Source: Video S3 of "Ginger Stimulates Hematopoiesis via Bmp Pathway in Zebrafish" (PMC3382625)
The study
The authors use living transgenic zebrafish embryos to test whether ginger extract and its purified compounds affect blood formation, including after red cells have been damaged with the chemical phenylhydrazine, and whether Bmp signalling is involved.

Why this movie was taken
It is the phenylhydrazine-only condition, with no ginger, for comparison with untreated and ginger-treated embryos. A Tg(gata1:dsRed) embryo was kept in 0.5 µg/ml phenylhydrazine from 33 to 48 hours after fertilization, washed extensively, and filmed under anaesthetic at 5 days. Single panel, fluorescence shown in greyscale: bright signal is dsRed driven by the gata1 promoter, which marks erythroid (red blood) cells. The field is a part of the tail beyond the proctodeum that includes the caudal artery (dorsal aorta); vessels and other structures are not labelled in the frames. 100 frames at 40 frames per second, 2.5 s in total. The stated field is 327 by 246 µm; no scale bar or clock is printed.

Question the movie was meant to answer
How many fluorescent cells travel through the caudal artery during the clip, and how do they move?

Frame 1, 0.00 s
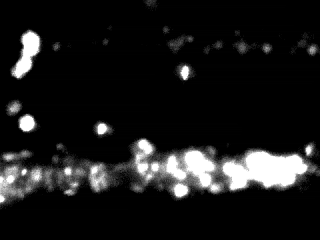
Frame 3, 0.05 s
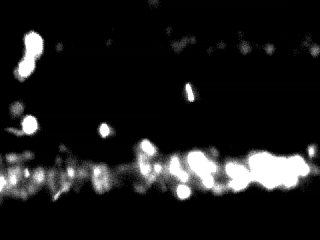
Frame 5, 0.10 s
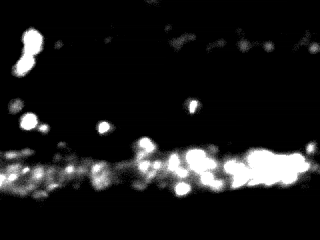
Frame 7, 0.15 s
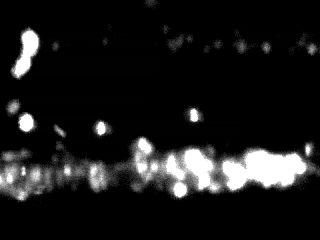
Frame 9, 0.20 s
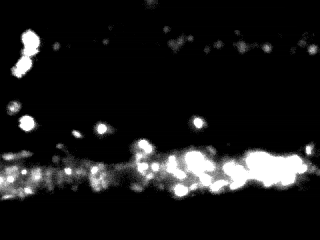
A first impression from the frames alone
Most stationary bodies above the band line up along one intersegmental vein that still carries flow. Seen: the descending erythroid cell (about frames 57-88) overlaps or skirts the dorsal pair, then the dim disc, then the large round cell, so four stationary bodies lie on one route. The tailward vein, travelled by two cells, has no such bodies along its free course. The one remaining isolated round cell above the band sits at the mouth of the intersegmental artery. The pair spans roughly 50 µm and the round cell about 16 µm (enlarged by saturation), against about 10 µm for slow travellers. Inference: the bodies are gathered at one vessel, not scattered. They could be perivascular macrophages that engulfed damaged dsRed cells, or swollen or clumped erythroid cells stuck to the wall. Since a cell passes, they are either outside the lumen or only partly blocking it. One vessel in one embryo could be chance.

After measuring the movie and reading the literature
Stationary glowing bodies along one fish tail vein
In one of the six zebrafish films examined, four bright bodies sit still beside a single small tail vein while one blood cell slips past without extra slowing, and a flat image of one fish cannot show what they are, whether they are inside the vein, or whether the red-cell poison put them there.

First, what cannot be shown. There is no vessel label, no macrophage label, no depth and one embryo, so the nature of the bodies, their side of the vessel wall and any link to phenylhydrazine are untested.

When red cells are destroyed, something must trap or clear the remains. The first reader noticed bright motionless bodies along one intersegmental vein that still carries a cell. The alignment is present in projection. Motion summed over the clip draws two veins, an artery between them, the aorta and the ventral vein. Four of five bright bodies, three separate objects, lie 5-9 pixels from the path of the single cell descending the headward vein; the tailward vein, used by two cells, has none. Random placement on one vessel gives about 1 in 1,200, but that test was made after seeing the pattern. Two things narrow it: the lowest body is almost as near the aorta (8 pixels), and about ten dim dots follow no vessel, probably pigment (inference).

The cell shows at the left edge of the pair, skirts the disc and rounds the round body. A second cell fell through the other vein in the same frames, a control for heartbeat. The headward cell moved at 0.55 of its speed above the pair and 0.57 beside it. The pair did not shift. So a tight plug is unlikely at the pair; the headward vein is simply slower throughout. Bodies outside the lumen, cells stuck to part of the wall, or bodies at another depth all fit. The image comes from a widefield macroscope and the bodies are saturated. The round body is no bigger than some moving cells; only the pair is too large to be one ordinary cell.

It does not repeat in the three other movies where such vessels can be traced. In the two other phenylhydrazine-only movies they cannot be traced, so those neither support nor refute it; they only lack large bright bodies. The ginger-treated embryo has faint blurs 8-12 pixels from vessels and a ring 30 pixels away. An untreated embryo has a parked bright body on its aorta, so one parked body does not need the drug.

The paper counts artery cells; the passages and figures examined do not mention these bodies. Drug-induced clots in the caudal vein and reporter signal in kidney macrophages are published. What is left is a location, in one fish: low interest until repeated in 3D with vessel and macrophage reporters.

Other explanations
1. Macrophages outside the vein that took up dsRed (about 25%). For: offset from the path, size of the pair; uptake of gata1 reporter after phenylhydrazine is published for adult kidney (PMC6171960). Against: no macrophage marker; 2.5 s is too short to see crawling.
2. Erythroid clump partly blocking the lumen (about 10%). For: phenylhydrazine clots of the caudal vein are published; the left vein is slower than the right. Against: slower equally above the pair and beside it, pair not pushed, normal chevron path.
3. Coincidental projection: bodies at another depth, in skin, or other fluorescent cells along the somite boundary that the vein follows (about 25%). For: widefield macroscope; off-vessel stationary signals exist (dot row; S4 ring 30 px from the nearest vessel); the test of 0.0008 is post hoc and assumes independence. Against: three separate objects near one path.
Excluded: duplicated frames and drift. Saturation is real and hides detail.

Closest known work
Nearest: PMC6171960 (opened, passages): phenylhydrazine in adult zebrafish sends macrophages into the kidney and gata1:GFP appears in them. Same drug and uptake idea; adult kidney sections, not live larval ISVs.
PMC12298986 (opened, passages): phenylhydrazine at 6 dpf gives erythrocyte aggregation and thrombosis in the caudal vein. Same drug and species; main vein, stained, acute exposure.
PMC8594921 (opened, passages): gata1:dsRed clots in the caudal vein plexus of smarca5 mutants; cites phenylhydrazine caudal vein thrombosis. Not ISVs.
PMC13234416 (opened, passages): gata1a:DsRed cells accumulate at a cut fin; macrophages engulf debris. Injury, not drug.
PMC3857185 (opened, passages): gata1:dsRed flow speed in the caudal artery. No stationary ISV bodies in the passages returned.
Left as new: only the location, three objects beside one ISV in one embryo.

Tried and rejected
Slowing or recoil at the bodies, as a plug would give: not found; the ratio to the neighbouring vein is unchanged. My earlier reading that the left vein's cell slows slightly at the pair (212 to 181 µm/s) is withdrawn, since the right vein fell equally. My earlier statement that absence in S5 and S8 counts against alignment is withdrawn: their ISVs are not traced. DA stream deflection at the round bodies: inconclusive because of saturation. First S4 ring distance (2 px) was the ring's own noise; corrected to 30 px. S1, S6, S9, S10 not opened (limit of five). Ten searches gave nothing closer (32 and none beyond).

